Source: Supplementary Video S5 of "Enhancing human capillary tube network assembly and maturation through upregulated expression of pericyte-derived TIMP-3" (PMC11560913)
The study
The authors grow human umbilical vein endothelial cells (ECs), alone or with human brain vascular pericytes, in 3D type I collagen gels in serum-free medium with defined growth factors. The pericytes carry GFP and a doxycycline-inducible transgene for TIMP-3, a metalloproteinase inhibitor. They test whether inducing it affects tube assembly.

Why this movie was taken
It is the uninduced co-culture condition: ECs plus TIMP-3-transgene pericytes, no doxycycline, described as filmed from 72 to 120 h of culture. Single brightfield panel, 10x objective; GFP is not shown, so colour does not separate the two cell types. One image every 15 min. The clock starts at 00:00:00 and ends at 21:15:00; about 182 distinct images suggest it passed 24 h once, giving about 45 h elapsed. Scale bar 100 µm.

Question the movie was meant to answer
How do the tubes and network in this co-culture behave over this period, in width, length and branching, when the transgene is not induced?

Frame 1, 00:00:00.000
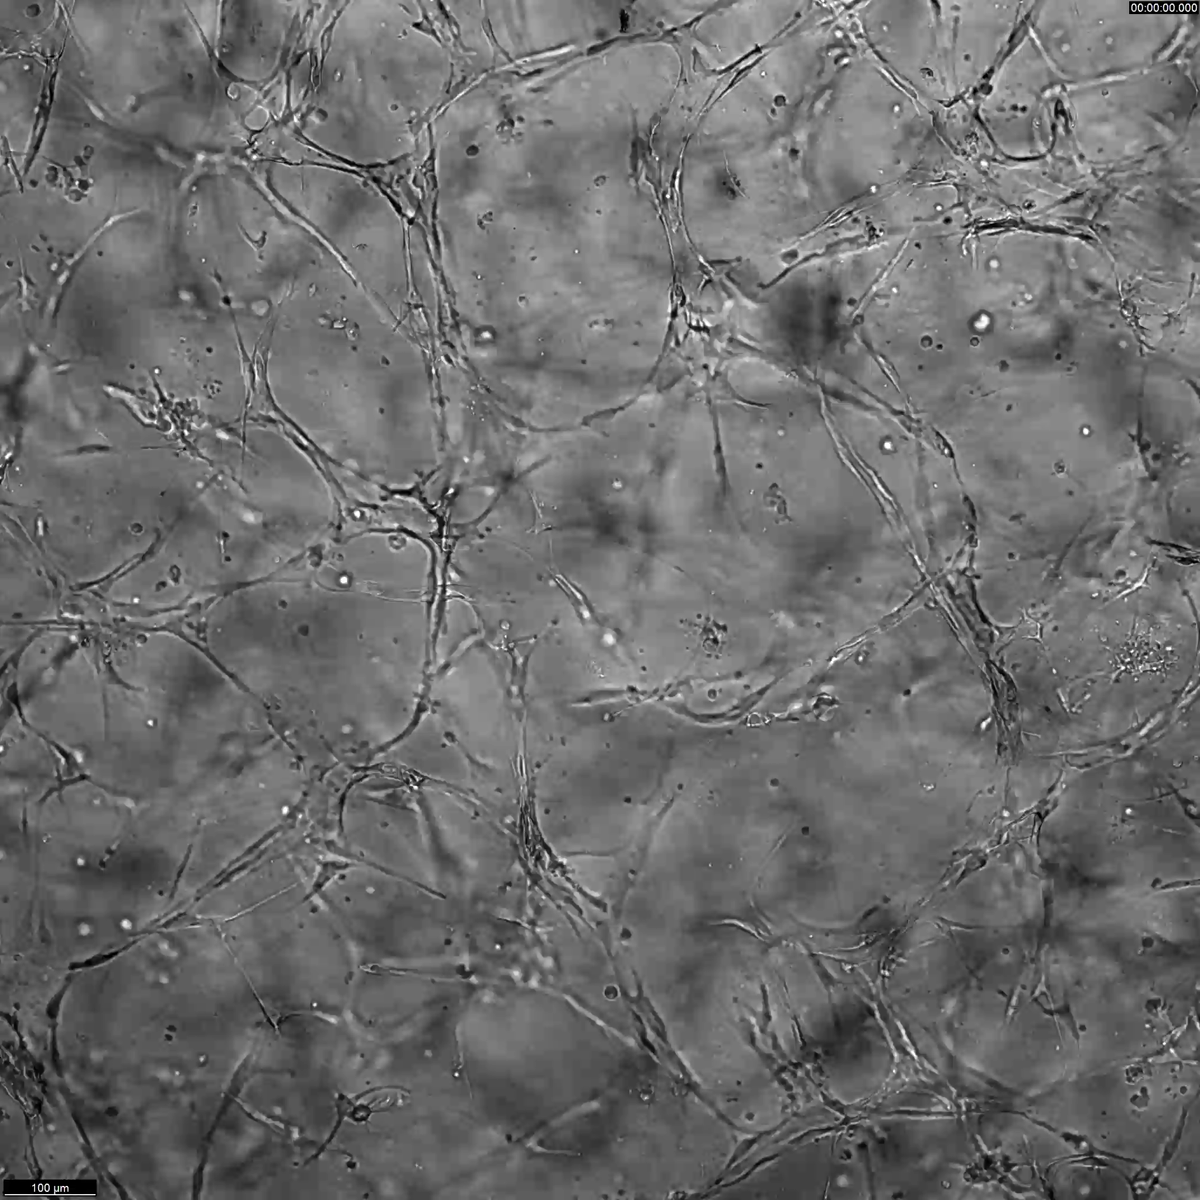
Human endothelial cells and brain pericytes are building a capillary-like network inside a collagen I gel, with defined growth factors and no blood flow. In related cultures, endothelial cells use integrins, Rho-family GTPases and the membrane-anchored protease MT1-MMP to open lumens and carve tunnels through the collagen. Pericytes, recruited by endothelial signals such as PDGF-BB, move along those tunnels, and the two cell types together deposit basement membrane, which goes with narrow, long tubes, whereas endothelial tubes alone widen and shorten (PMC9441561). TIMP-3 inhibits such proteases, so it could limit widening and protect tubes from regression. Without doxycycline, the extra TIMP-3 should be off, but brain pericytes normally express TIMP3 (PMC11219904), so this is probably a baseline rather than a TIMP-3-free condition.

At about 72 h, assembly is already well advanced. Endothelial cells have joined into multicellular cords and tubes that meet at branch points and enclose wide areas of collagen. Several segments show paired, roughly parallel walls about 10–20 µm apart, consistent with lumens, although brightfield cannot prove they are open. Other segments are thin or end blindly with fine processes, suggesting the network is still incomplete or being remodelled. Granular clusters are probably dead cells. Pericytes cannot be identified here; some spindle-shaped cells along the tubes may be pericytes. Segments out of focus may continue at other depths.

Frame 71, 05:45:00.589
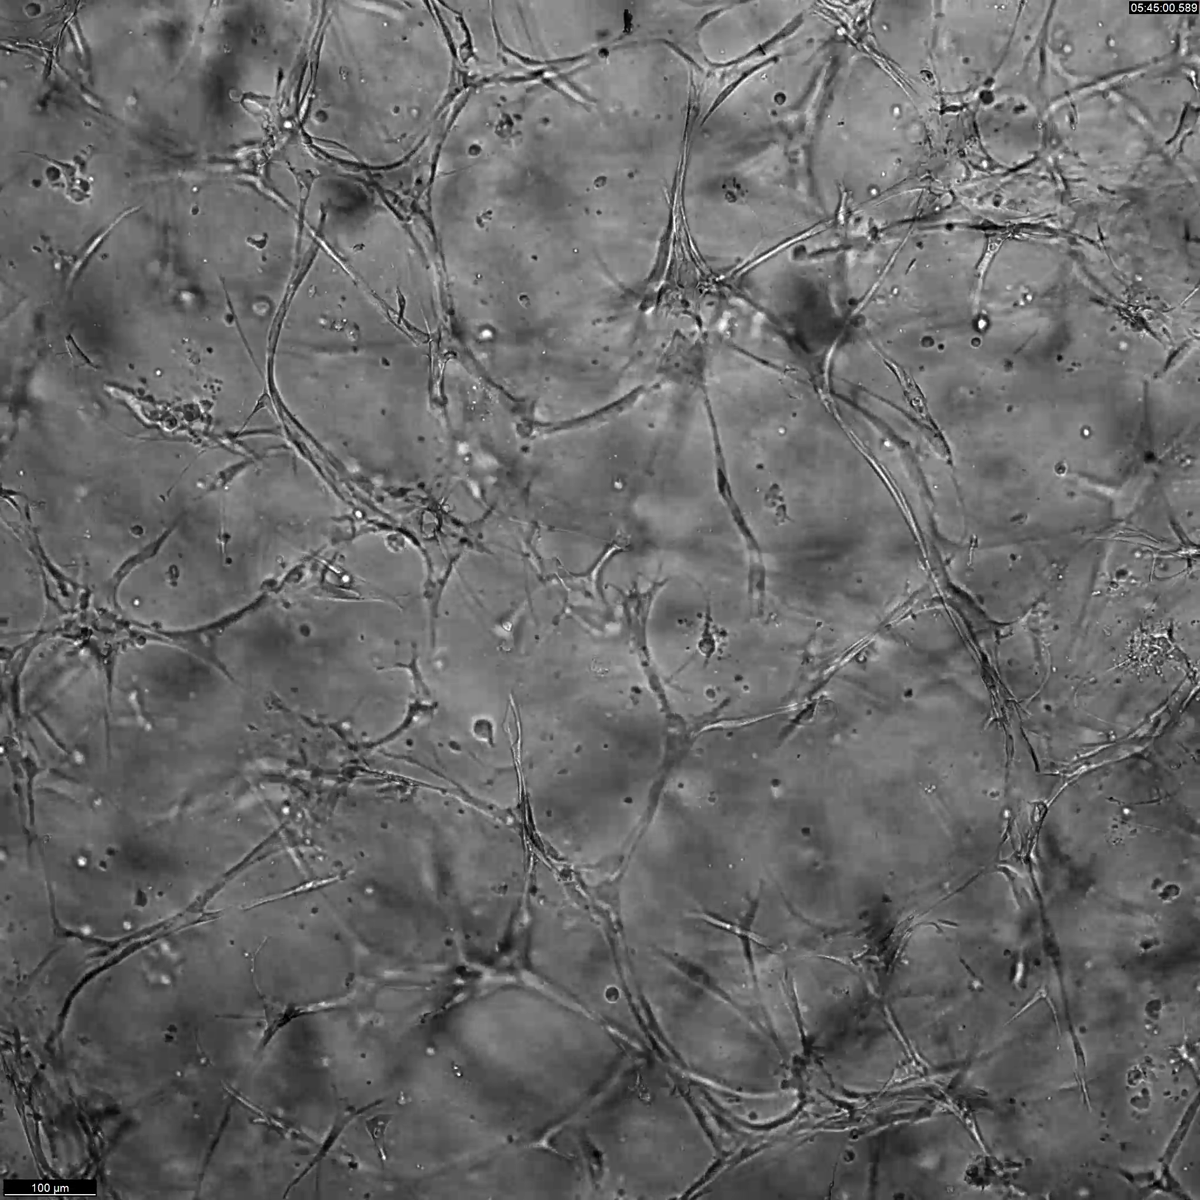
Endothelial cells are rewiring the network rather than simply adding to it: over nearly 6 h they gain, lose and move connections. The blind tube end near the upper central hub reaches it after about 2 h, and the joined segment straightens as if under tension. The free end of the central tube now meets another cord at a new Y-junction. Beneath the hub, a sprout lengthens by roughly 100 µm, almost all of it by about 04:30, probably led by an endothelial tip cell degrading and pulling on collagen, though a pericyte could look similar. At about 04:45–05:00 its leading part looks parted from the shaft, which ends in a small foot; the two are continuous again by 05:30. The sprout is therefore probably at least two cells that briefly pulled apart, unless the gap left the focal plane.

Meanwhile, the two vertical cords left of centre part, the first by about 03:30, leaving tapered ends, and one branch beside a well-defined tube thins to a thread while that tube persists. Without flow, this pruning probably reflects lost adhesion, retraction or cells migrating into neighbouring branches. Surviving walled segments stay slender, with no general widening. Brightfield cannot show whether the new contacts share a lumen, or whether pericytes or their own TIMP-3 determine which branches survive.

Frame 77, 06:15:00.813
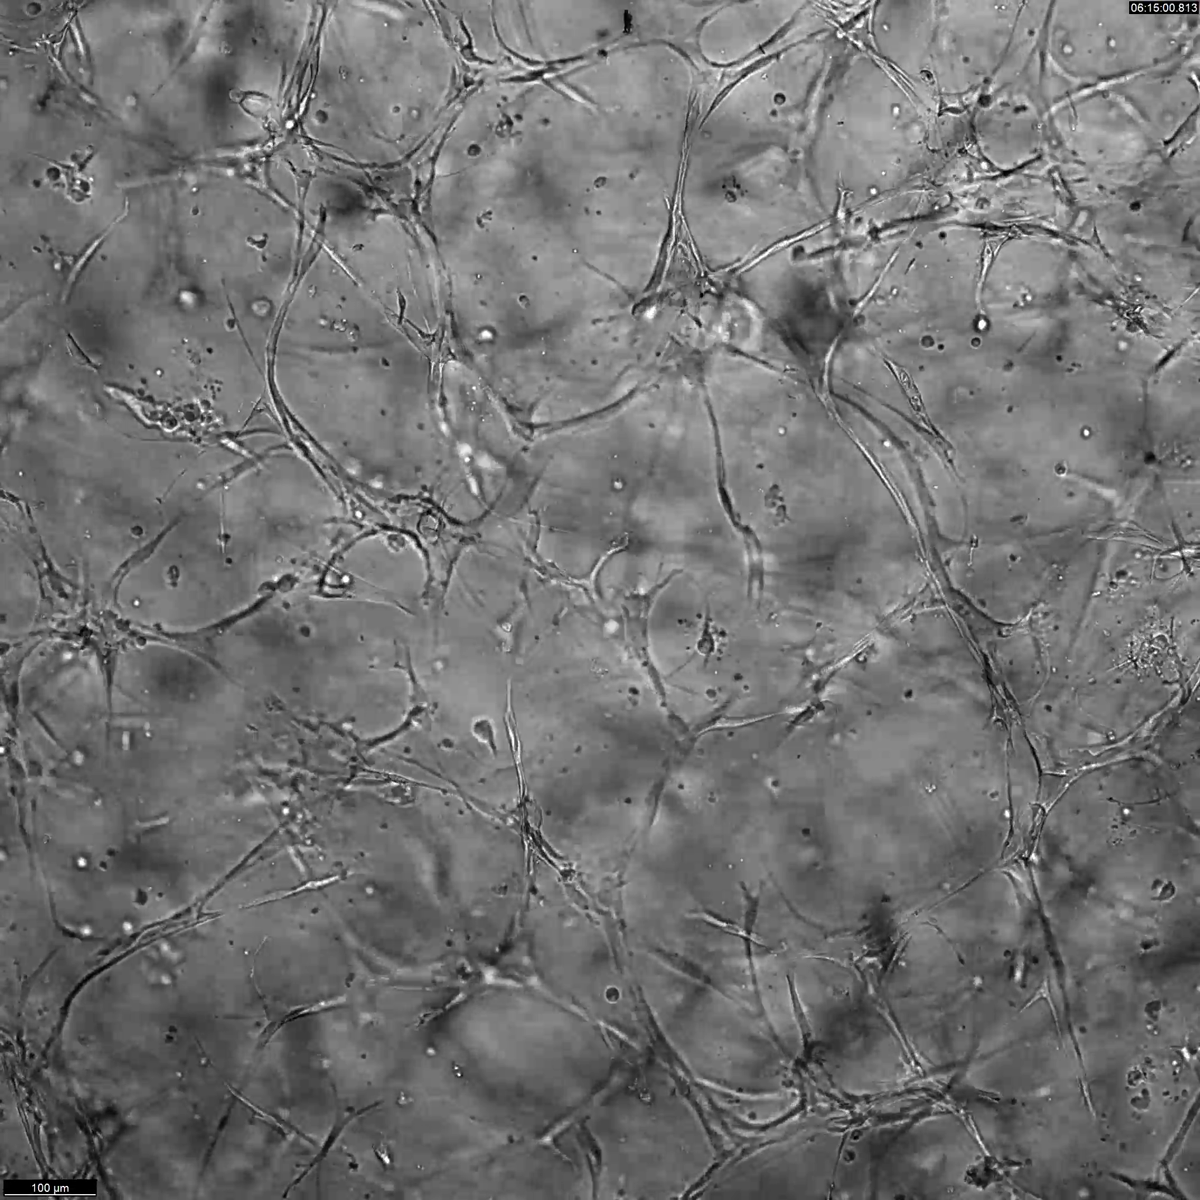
Over this half hour the endothelial network mostly holds its layout, so the rewiring seen earlier takes hours rather than minutes. The sprout beneath the upper central hub has all but stopped advancing: its tip stays within about 15 µm of its earlier position while its lower shaft bends slightly. A pause like this probably means its leading cell is gripping and remodelling the collagen rather than moving forward, though the tip could also be turning out of the focal plane.

At the hub, a rounded, bright-rimmed profile becomes clearer within the first 15 minutes and then persists. It may be a rounding cell or a fluid-filled space, and brightfield cannot distinguish them. The cord below the central Y-junction looks fainter, but several neighbouring cords also soften, so a slight focus change is likelier than regression. The long walled tube on the right keeps its course and narrow width, with no sign of widening or collapse.

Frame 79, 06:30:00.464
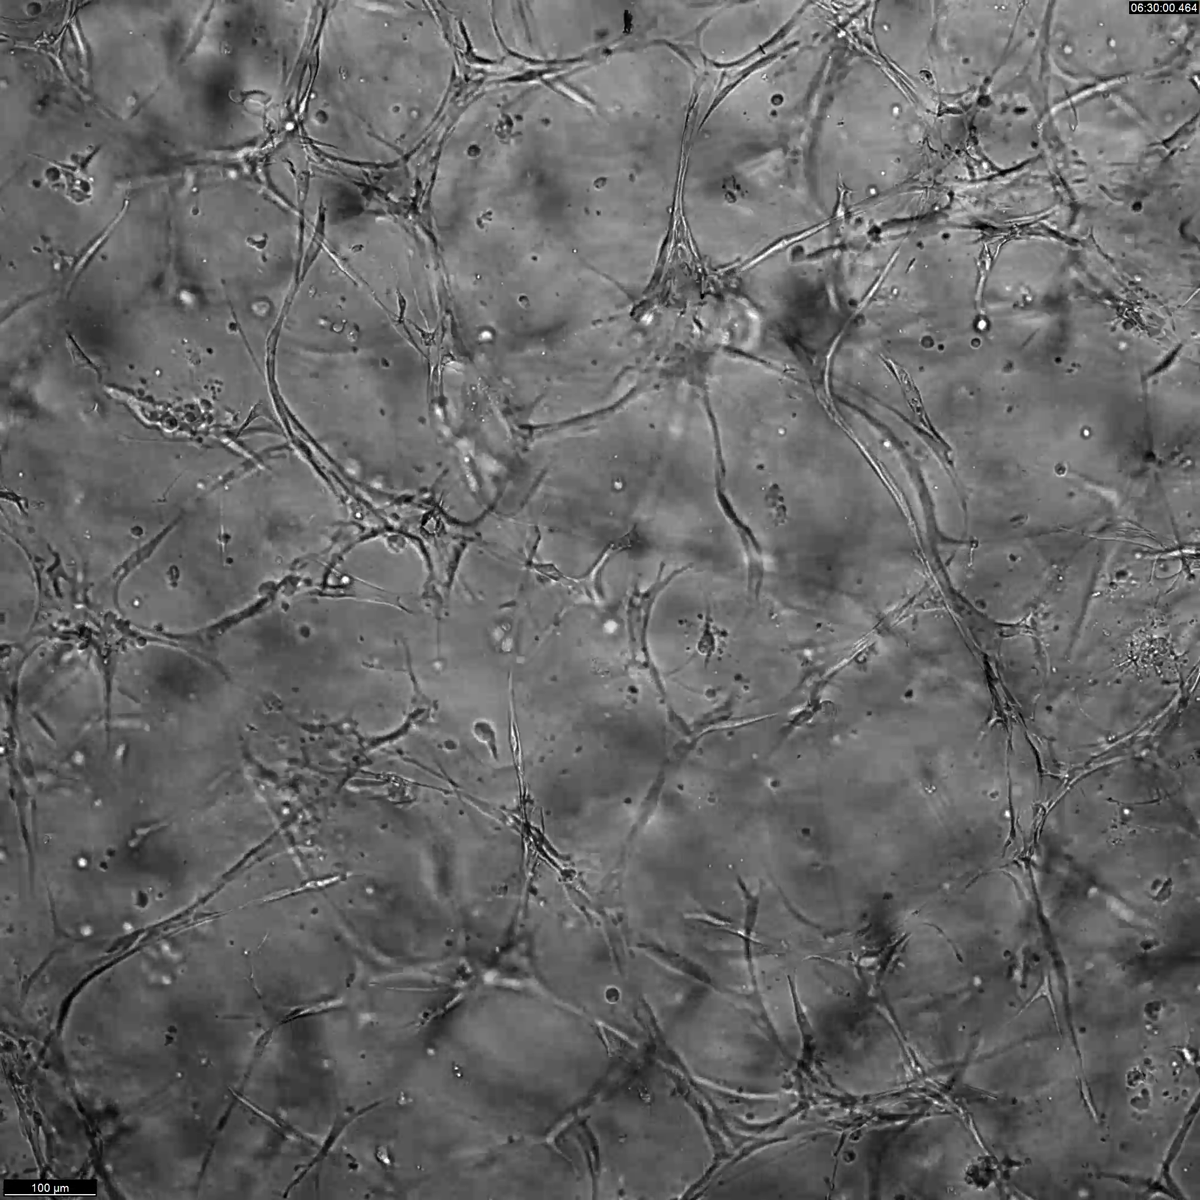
The endothelial network shows no clear gain or loss of a connection over this 15 minutes, consistent with rewiring on a scale of hours. The sprout beneath the upper central hub stays paused, its tip in place, so its leading cell is probably still anchored in the collagen and has not retracted. The long walled tube on the right keeps its width and course, which suggests its walls and surrounding matrix are mechanically stable for now.

The rounded, bright-rimmed profile at the hub also persists without obvious blebbing or fragmentation, giving no sign of acute cell death, though it could still be a cell or a fluid-filled space. Several cords fade while others sharpen across the gel, more consistent with a focal shift than with regression; the weakened link left of the hub therefore cannot be called a break yet.

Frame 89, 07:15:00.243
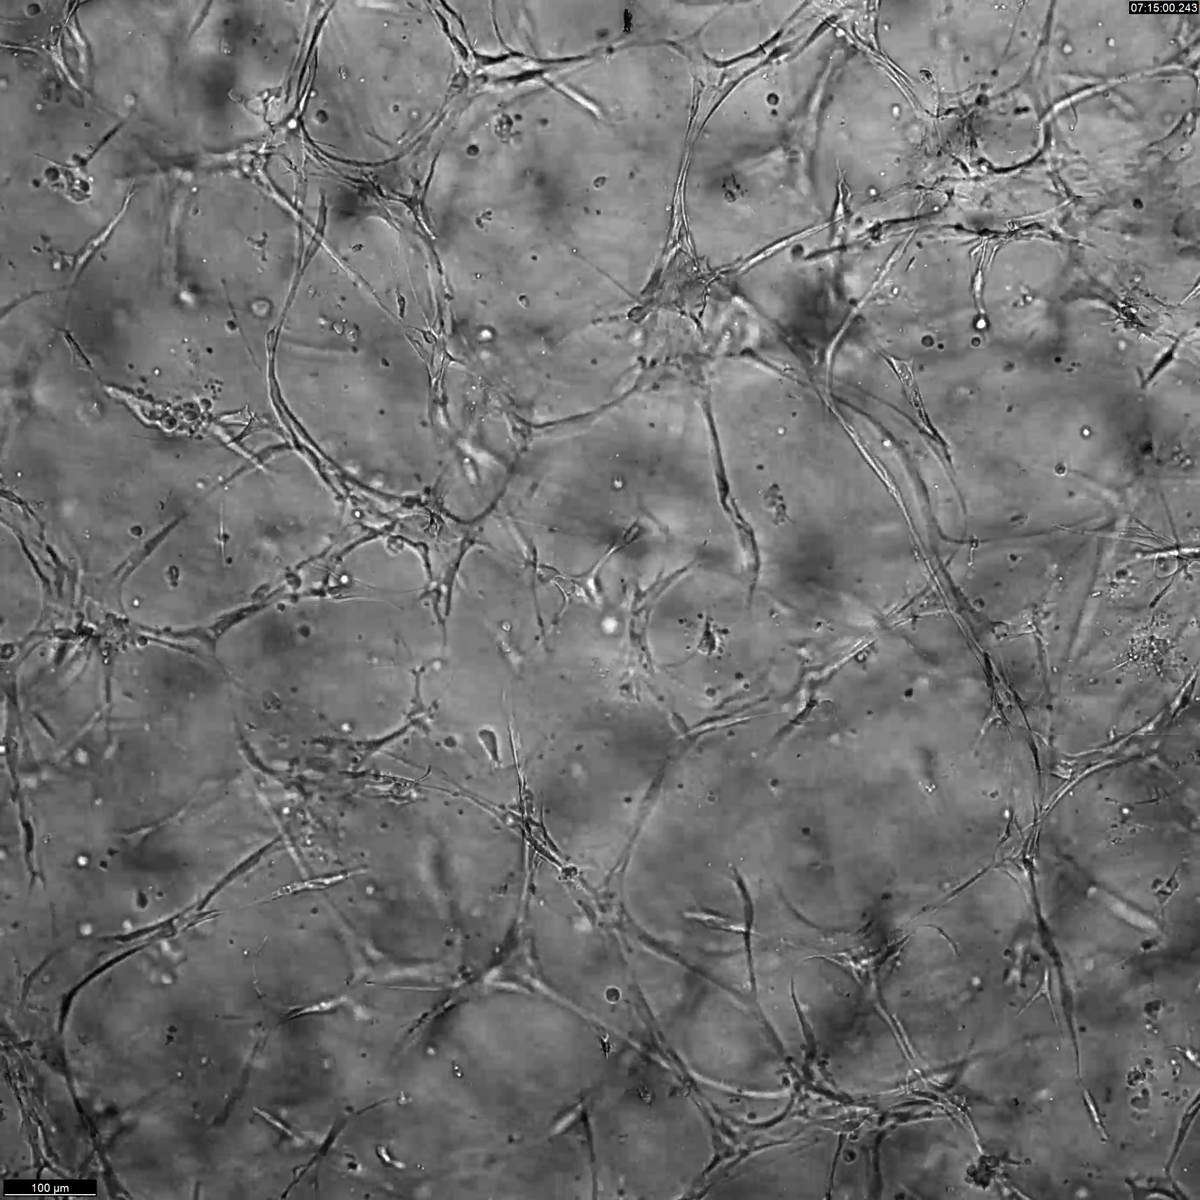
The endothelial network keeps its main connections over these 45 minutes, while movement is confined mostly to individual cells at free ends. At the lower right, the spindle-shaped cell at the tip of the descending cord moves roughly 15–20 µm farther out, leaving only a thin strand behind it. This probably reflects protrusion and traction on the collagen by a leading endothelial cell, but a pericyte moving along or off the cord could look the same.

The sprout beneath the upper central hub remains paused without retracting, so its grip on the matrix has lasted about an hour or more. The link left of the hub is still traceable, and the cord below the central Y-junction sharpens and can be followed down to the lower network. Both observations support the earlier view that their fading came from focus rather than regression. The long walled tube on the right neither widens nor collapses. The hub's rounded profile is less distinct, but focus changes leave its fate unresolved.

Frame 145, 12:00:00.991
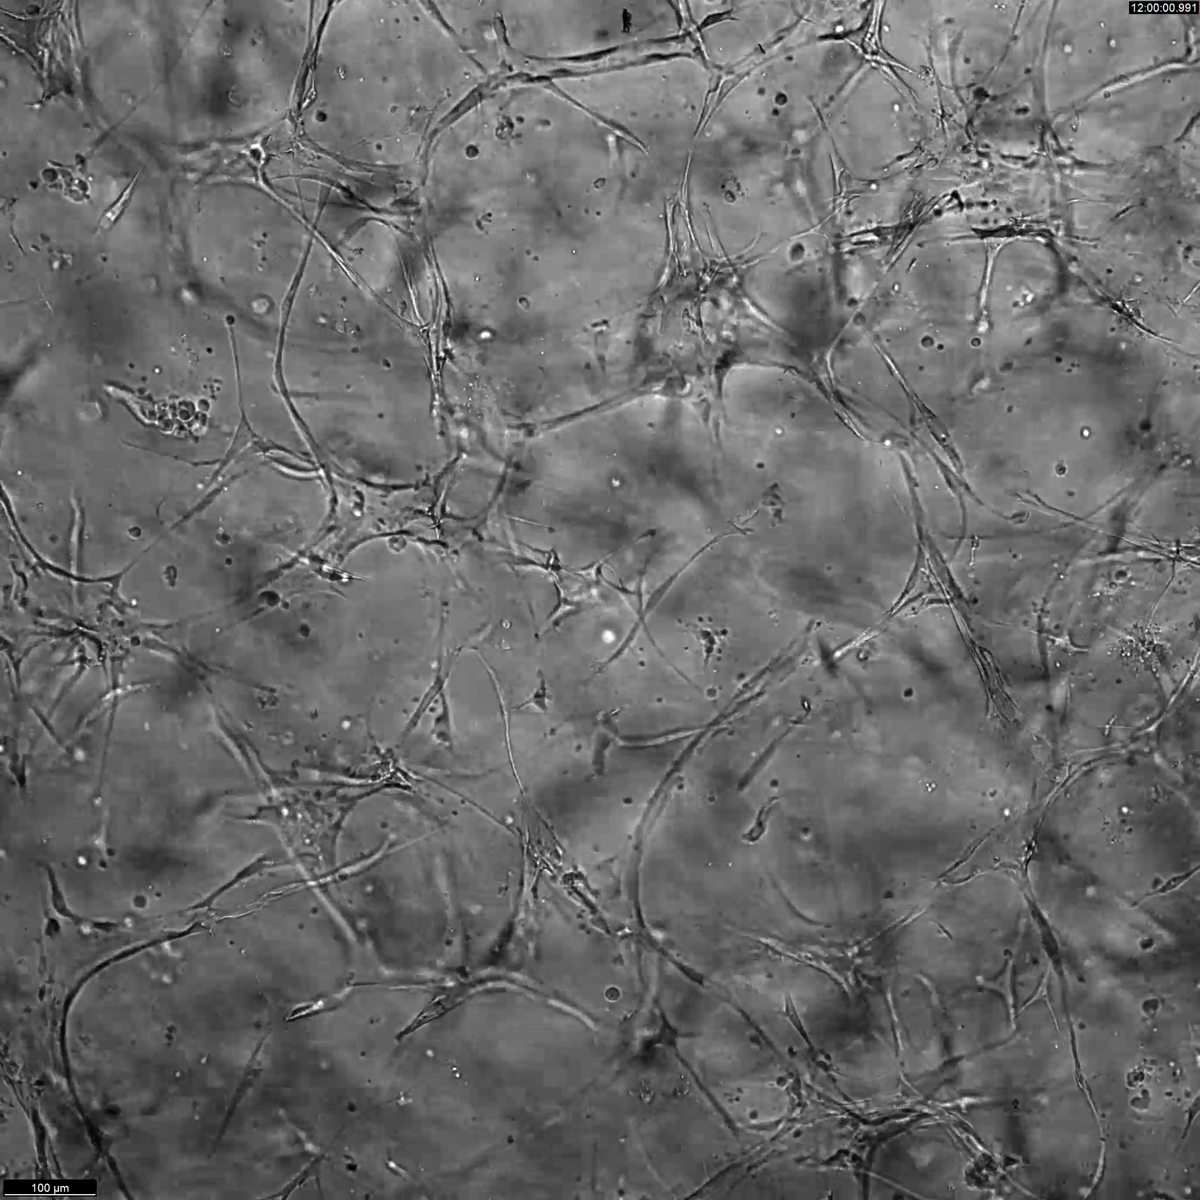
The network keeps making and losing connections over these nearly five hours, at about the same hourly pace as before, so the larger change reflects the longer interval. Under the upper central hub, the link from the left and the tube to the right join into one smooth arch by about 08:30, probably drawn taut by contraction. A vertical cord left of centre that broke in the first hours is bridged again by about 09:30, although it is thin by 12:00.

The sprout beneath the hub finally meets processes from a neighbouring cord below, touching by about 09:00 and forming a junction by 09:30. That contact fails by about 11:00, and by 12:00 the sprout has pulled back to a short stub at the hub. The join probably lacked strong enough cell–cell adhesion to resist contractile pull, though partial movement out of focus could exaggerate the loss.

The long walled tube on the right was less stable than I suggested: it thins at mid-length and frays out before the lower junction, while its side junction is drawn into a triangular web. The central tube loses its upper-left arm but becomes a smoother arc, and the lower-right tip advances about 50–60 µm. Tubes remain slender, so any change in network extent comes from connectivity rather than widening.

